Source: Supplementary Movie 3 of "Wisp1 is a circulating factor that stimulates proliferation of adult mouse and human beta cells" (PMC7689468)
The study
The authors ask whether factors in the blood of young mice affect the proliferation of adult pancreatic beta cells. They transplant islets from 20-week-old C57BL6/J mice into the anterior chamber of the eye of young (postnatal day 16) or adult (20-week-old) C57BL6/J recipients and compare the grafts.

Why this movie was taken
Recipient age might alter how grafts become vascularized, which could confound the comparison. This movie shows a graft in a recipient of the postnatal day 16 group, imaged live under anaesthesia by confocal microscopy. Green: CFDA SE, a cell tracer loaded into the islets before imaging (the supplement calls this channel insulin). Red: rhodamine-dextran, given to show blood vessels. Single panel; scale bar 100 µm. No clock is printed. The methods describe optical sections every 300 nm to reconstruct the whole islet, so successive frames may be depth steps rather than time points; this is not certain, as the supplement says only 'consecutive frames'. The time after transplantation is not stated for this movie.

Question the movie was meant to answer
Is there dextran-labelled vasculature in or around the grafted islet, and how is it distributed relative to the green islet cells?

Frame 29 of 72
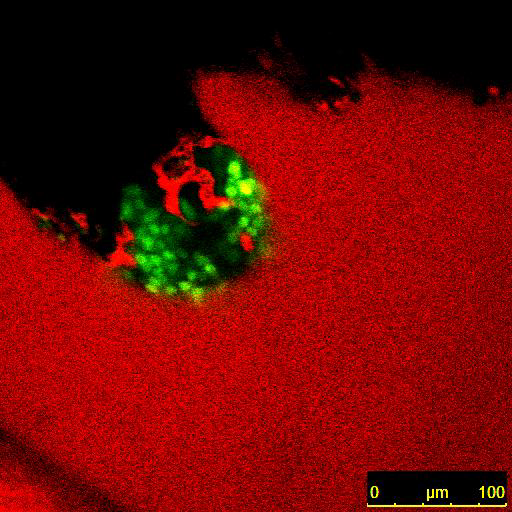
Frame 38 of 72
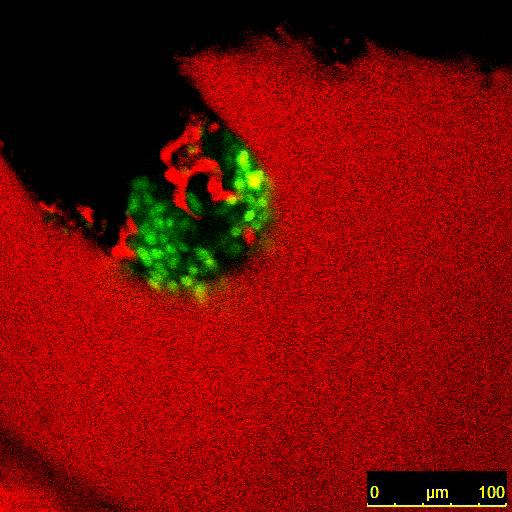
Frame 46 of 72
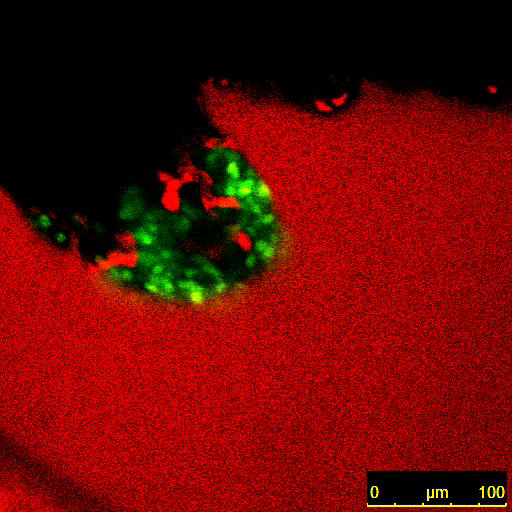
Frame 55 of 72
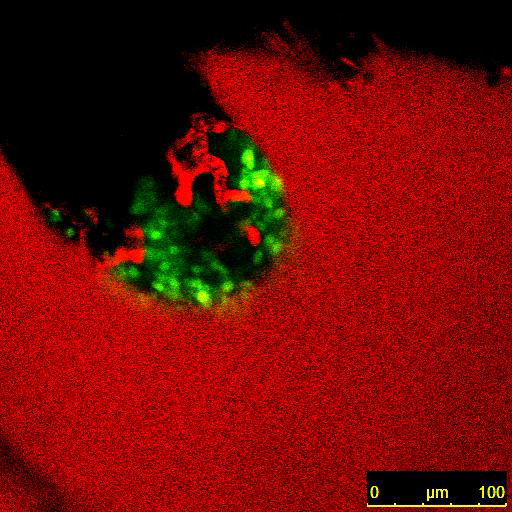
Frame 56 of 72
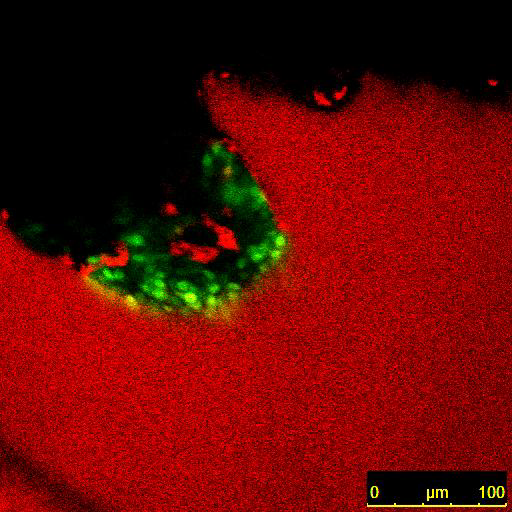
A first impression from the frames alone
Two arms of one mesh look differently filled: flecked limb, uniform and blunt-ended lobe. Seen: the curved limb carries dark flecks and cross-bars whose pattern changes between closely matched planes (notes: about twice the variation of neighbouring fluid). The joined wide lobe looks solid and ends bluntly. In deeper planes (56, 58, 67) it shrinks to a round profile without a visible onward branch. Established: red cells exclude plasma dextran, and red cells can divide unevenly at capillary branches. Inference: the limb may carry red cells while the lobe is plasma-rich, stagnant or a blind-ended sprout, so a dextran-filled vessel need not be a perfused one. Display saturation in the lobe and small depth shifts in the limb are serious alternatives.

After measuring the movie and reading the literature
Flecked and clear capillaries in one islet graft
In one capillary mesh of one islet grafted into a mouse eye, two segments show dark specks that change from frame to frame, as passing blood cells would, while two joined bulges look brighter and more even; what fills the bulges, and whether they are dead ends, is untested.

The decisive tests cannot be run on these files: labelled red cells, fast line scans and a motion-corrected raw stack. Blood cells, flow and dead ends are therefore inferred. Everything below concerns one mesh in one graft.

The first reader saw a flecked limb beside a solid, blunt lobe and wondered whether a dextran-filled vessel must be perfused by cells. In this movie the lobe's smoothness is no evidence, because half its pixels are near full scale. Supplementary Movie 2 holds the same planes, dimmer: main frames 26-72 match its frames 1-47 in 47 of 47 cases, and its red never exceeds 163.

In that unclipped copy I compared 20 closely plane-matched frame pairs using vessel interiors only. The limb varied more than the lobe, relative to brightness, in 20 of 20 pairs, and in absolute terms in 19 of 20. The upper arm behaved likewise (20 and 18). The lobe was brighter than the limb in 20 of 20. Limb variation did not depend on plane match, and residual patterns barely carried over between successive sampled frames, while the same frame in the two copies agreed at 0.75. Moving cells that exclude dye are the likeliest cause, about 75%.

Several results cut against the fuller story. The lobe fluctuates more than fluid in 20 of 20 pairs. The left arm is intermediate, exceeding the lobe in absolute terms in only 5 of 20. Without per-pair local registration, over more loosely matched planes, the contrast falls to 1.5-fold. Limb detail is partly retained in the best-matched pairs (r 0.20-0.55, box including edges). The lobe reaches deeper than the limb, so the 4 Airy pinhole could average cells away, although the limb's foot is even without that depth. A cell-poor lobe stands at about 45%.

The geometry was misread in part. The even, bright foot belongs to the flecked limb itself. The lobe tapers in shallower planes (frames 21-40) to a tail 3-4 um wide. No onward vessel was seen, so a sprout is possible; blind or stagnant, about 20%.

There is no independent repeat: 0 of 4 other movies allowed a clean test. The paper uses the movies only to compare vascularization; Figs 1 and 3 and Supplementary Fig. 1 show fixed grafts without filling. Uneven red-cell distribution in immature networks is known from PMC8220266; what is left is one possible example in an islet graft. Practical note: Movies 2 and 3 share frames and should not be counted as two grafts.

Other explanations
1. Optical averaging: a thick section blurs cells in a deep lobe and makes it brighter. Not excluded, about 40%. For: 4 Airy pinhole; in deep frames 50, 58, 60 the lobe peak is 49-57 and the limb 17-19, so the lobe extends further. Against: the foot is even without that depth (21-28 in the same frames).
2. Clipping alone. Refuted as the sole cause: the contrast remains unclipped, though clipping inflated it from 2.2x to 3.9x on the same boxes.
3. Depth shift makes the limb flecks. Disfavoured, about 10%: limb variation is flat against plane match; partial carry-over keeps it open.
4. Photon or codec noise. Disfavoured, under 5%: the limb exceeds fluid in 20 of 20 pairs and the two separately scaled copies agree at 0.75. Noise does rise with signal, but the limb is no brighter than the lobe.
5. Sprout with a thin tip. Not excluded, about 20%: no continuation seen beyond the tail, but it may leave the plane.
6. Endothelial nuclei as dark flecks. Unlikely, about 5%: the pattern changes between frames; Movie 2 blue is too compressed to test.

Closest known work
Nearest: PMC8220266 (passages opened). Simulated postnatal mouse retina plus live zebrafish: very uneven red-cell distribution in immature networks through plasma skimming, some larger vessels devoid of cells. Same: cell-rich beside cell-poor segments in a young network. Differs: not an islet graft, not dextran exclusion. Left as new: only one possible example in an islet graft.
PMC8142941 (passages opened): native mouse islets with dextran and DiI-labelled red cells; red-cell speed mapped. Differs: native pancreas; no plasma-only pocket in the passages read.
PMC12627478 (passages opened): islet grafts on dura, dextran plus DiD-labelled red cells at 55.5 fps. Differs: site, later graft; no clear-versus-flecked comparison in the passages read.
Search abstracts only: PMC6890581, PMC12428581; PMC12340613, PMC10495839.

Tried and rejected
Using lobe smoothness in the main movie: rejected, 51% near full scale. Depth drift and codec noise as the source of limb flecks: disfavoured. A two-class split of segments: rejected, since the left arm is intermediate and the lobe exceeds fluid noise. Blunt lobe as a dead end: weakened by the tail. Fluctuation maps in Movies 1, 4, 5: dominated by edges and low signal, not used. Movie 1's evenly bright round profile looks clipped and was not scored.

